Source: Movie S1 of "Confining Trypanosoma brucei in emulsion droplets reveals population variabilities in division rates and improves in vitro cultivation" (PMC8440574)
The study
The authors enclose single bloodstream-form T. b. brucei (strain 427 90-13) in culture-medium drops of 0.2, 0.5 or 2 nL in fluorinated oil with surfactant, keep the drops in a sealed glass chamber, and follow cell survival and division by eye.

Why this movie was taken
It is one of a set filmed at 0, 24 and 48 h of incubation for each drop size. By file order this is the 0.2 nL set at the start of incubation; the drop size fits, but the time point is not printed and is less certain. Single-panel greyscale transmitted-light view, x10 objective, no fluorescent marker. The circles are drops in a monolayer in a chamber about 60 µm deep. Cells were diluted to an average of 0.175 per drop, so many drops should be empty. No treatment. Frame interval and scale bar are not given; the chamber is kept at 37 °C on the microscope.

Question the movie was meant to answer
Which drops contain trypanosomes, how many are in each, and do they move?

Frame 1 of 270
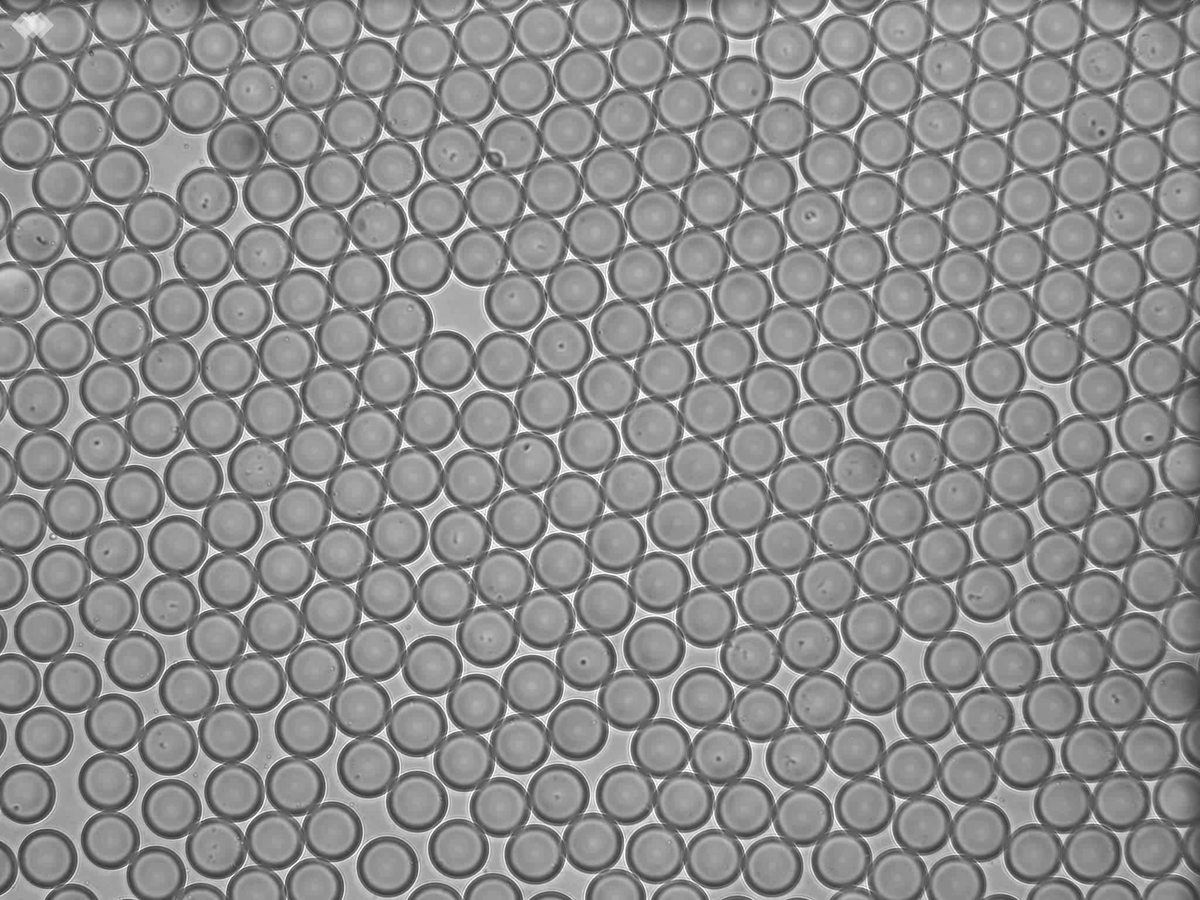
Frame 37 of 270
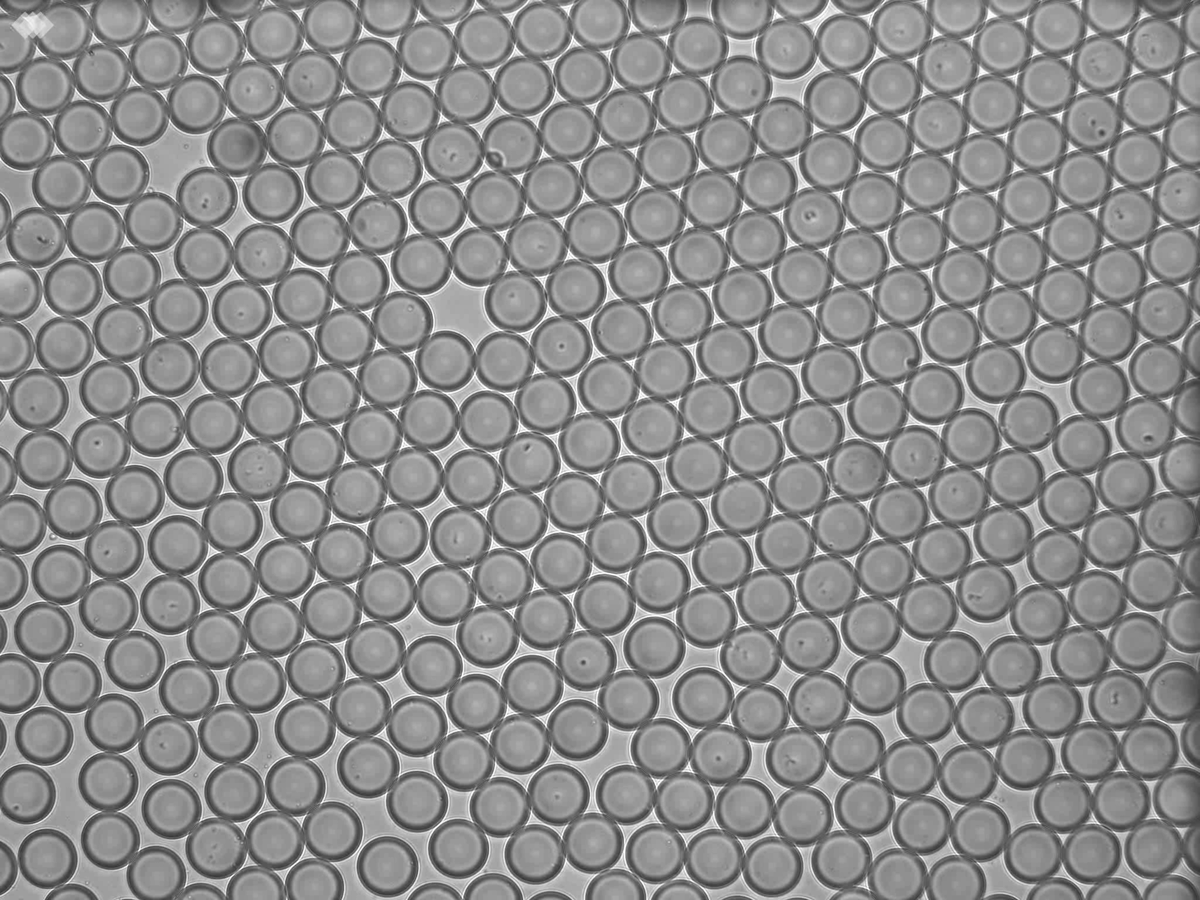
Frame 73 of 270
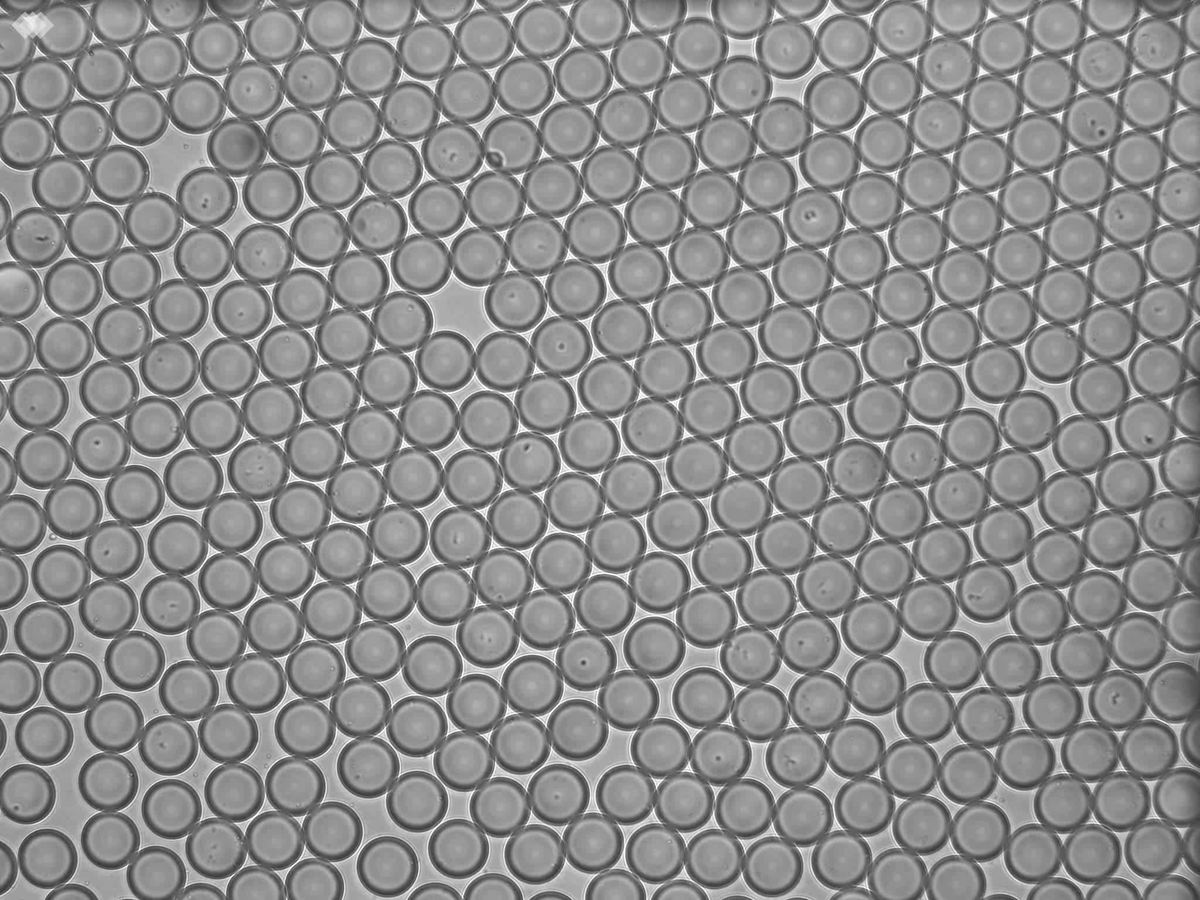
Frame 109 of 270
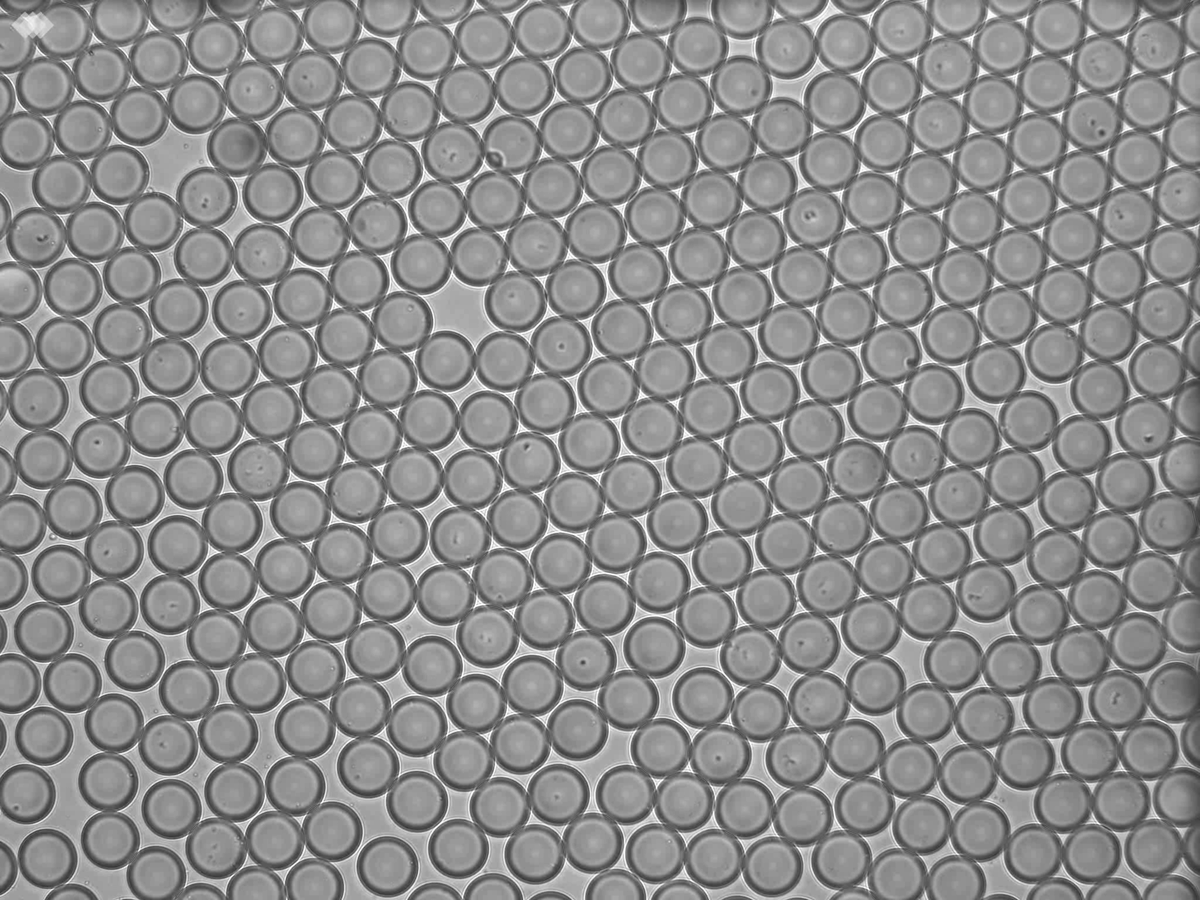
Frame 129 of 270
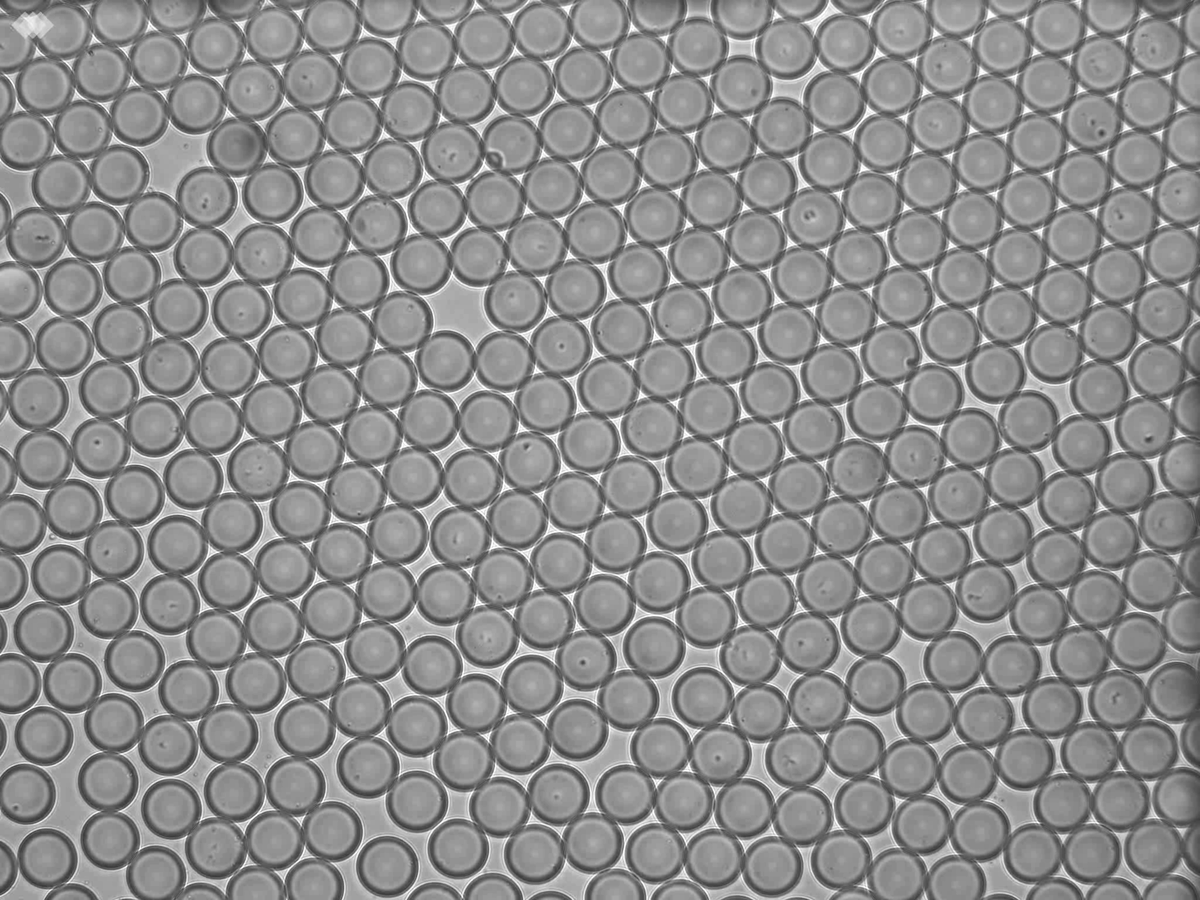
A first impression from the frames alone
Motility is nearly all-or-none between drops: about four active drops among roughly 50-60 marked ones. Seen: only three drops clearly flex and one probably does, while the other marks keep place and outline from the first frames to the last. My earlier matching of 299 drops across three films of this field counted moving cells in 38, 37 and 4 drops, so this looks like a late collapse of motility and not slow thinning. Inference: each drop may cross its own metabolic threshold, through glucose exhaustion or pyruvate and acid build-up, within a narrow time window, with a few drops lagging. Established: slender forms depend mainly on glycolysis and die quickly without glucose. It matters because each drop is an independent culture, so the spread of collapse times would separate a shared cause from cell-to-cell variation. The time point is inferred, and stillness is not proof of death.

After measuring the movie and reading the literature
Most droplet-trapped trypanosomes stopped moving by 48 hours
In this film, which is really the 48-hour one, only 3 to 5 of 44 drops that earlier held moving parasites still show movement; the authors already plot this late loss, which is spread over more than a day.

What cannot be tested here comes first: why the cells stopped, and whether quiet cells beat now and then. No sensor, dye or longer recording exists.

The observation holds. I aligned every drop and scored movement inside it with one measure in three films of the same field. Moving drops number 40, 37 and, in this film, 5: three flex plainly, one weakly, one is ambiguous. The measure finds movers readily in the sister films, so compression cannot explain the quiet drops, though it might hide faint twitching. A weak excess of motion scores in formerly moving drops remains unexplained.

This is the 48-hour film, not the start. Moving bodies go from 44 to 55 to 3, and the 0.5 nL files follow the same order.

The interpretation is partly right. Loss is late: 6 of 40 moving drops fell still in the first day, 32 of 37 in the second. That is not thinning at a constant rate. But two films a day apart cannot show a narrow collapse, and the paper supplies the missing points. Its Fig. 3b falls from about three quarters of drops at 24 h to 0.55, 0.36 and 0.06 at 28, 32 and 48 h (my readings). The authors score death as no movement for 2-3 minutes, so this is the same quantity.

Nor are drops strictly all-or-none. At 24 h, 6 of 37 moving drops also contain a still mark, against 6 of 249 never-moving drops (p=0.0016) and 1 of 40 moving drops at 0 h (p=0.051). The authors label such a drop in Fig. 2d, and one 0.5 nL drop at 48 h shows one moving and two fixed objects. Against this, 31 of 37 drops show no still mark, the count depends on the threshold, and some marks may be debris.

A glucose budget from a published rate and an assumed 25 mM gives 52 h for one cell and 26 h for two. That makes shared nutrient stress plausible but proves nothing. Drops with one mover did not survive better than fuller ones (2 of 17 versus 2 of 18), a test with almost no power.

So this is the late end of a survival curve the authors already plot. What is left is small: per-drop fates for one field, and a hint that cells sharing medium can stop at different times. Hourly filming between 24 and 48 h, scored cell by cell, would settle it.

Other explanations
1) Drop-wide metabolic threshold in a narrow window: about 10% in strict form. For: late-weighted loss (32/37), 31/37 drops without a still mark, and a budget from 160 nmol glucose/min/10^8 cells: 2.3 pmol/cell/day against 5 pmol per drop if glucose is 25 mM (general knowledge of IMDM), so 52 h for one cell, 26 h for two. Against: broad decline in Fig. 3b, mixed drops, and no survival advantage for one-mover drops (2/17 versus 2/18; very low power). A looser form, shared stress with variable tolerance, stays open and overlaps my reading.
2) Film is the start of incubation: about 1%; contradicted by cell-count order in both drop sizes.
3) Codec or focus artefact causing the contrast: below 3%; the same measure finds 40 and 37 drops in sister films. It could hide weak twitching.
4) Intermittent beating: about 10% that some quiet drops beat occasionally. The clip is short and untimed; the authors waited 2-3 min. A longer recording is the missing test and cannot be run here.

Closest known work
PMC8440574 (source, opened): nearest; same cells, same motion criterion, the same loss at nine times. What is left: per-drop fates for one field (6/40 then 32/37) and a mixed-drop count (6/37), which I did not see given. PMC10409291 (opened, selected passages): glucose consumption rate; no confinement. Not opened, abstracts only: PMC3868518 (reliance on glycolysis), PMC10745224 (microfluidic traps for imaging), PMC6307712 (glycerol use without glucose uptake).

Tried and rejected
Whole-frame registration locked on to the static watermark. The first motion score included the drop rim. The dark-pixel count flagged over 210 drops per film. Frames 123-132 and 155-180 of main have whole-field jumps, so scoring used frames 12-120. The still-mark count depends on settings: mixed drops 6, 6, 6, 11, 7, 7 of 37 over six settings, with never-moving background 4-55 of 249; at the loosest setting (11/37 versus 55/249) the excess is small. In the main film the mixed count is 1-3 of 5, too few to use. The first reader's 38/37/4 is reproduced closely (40/37/5).

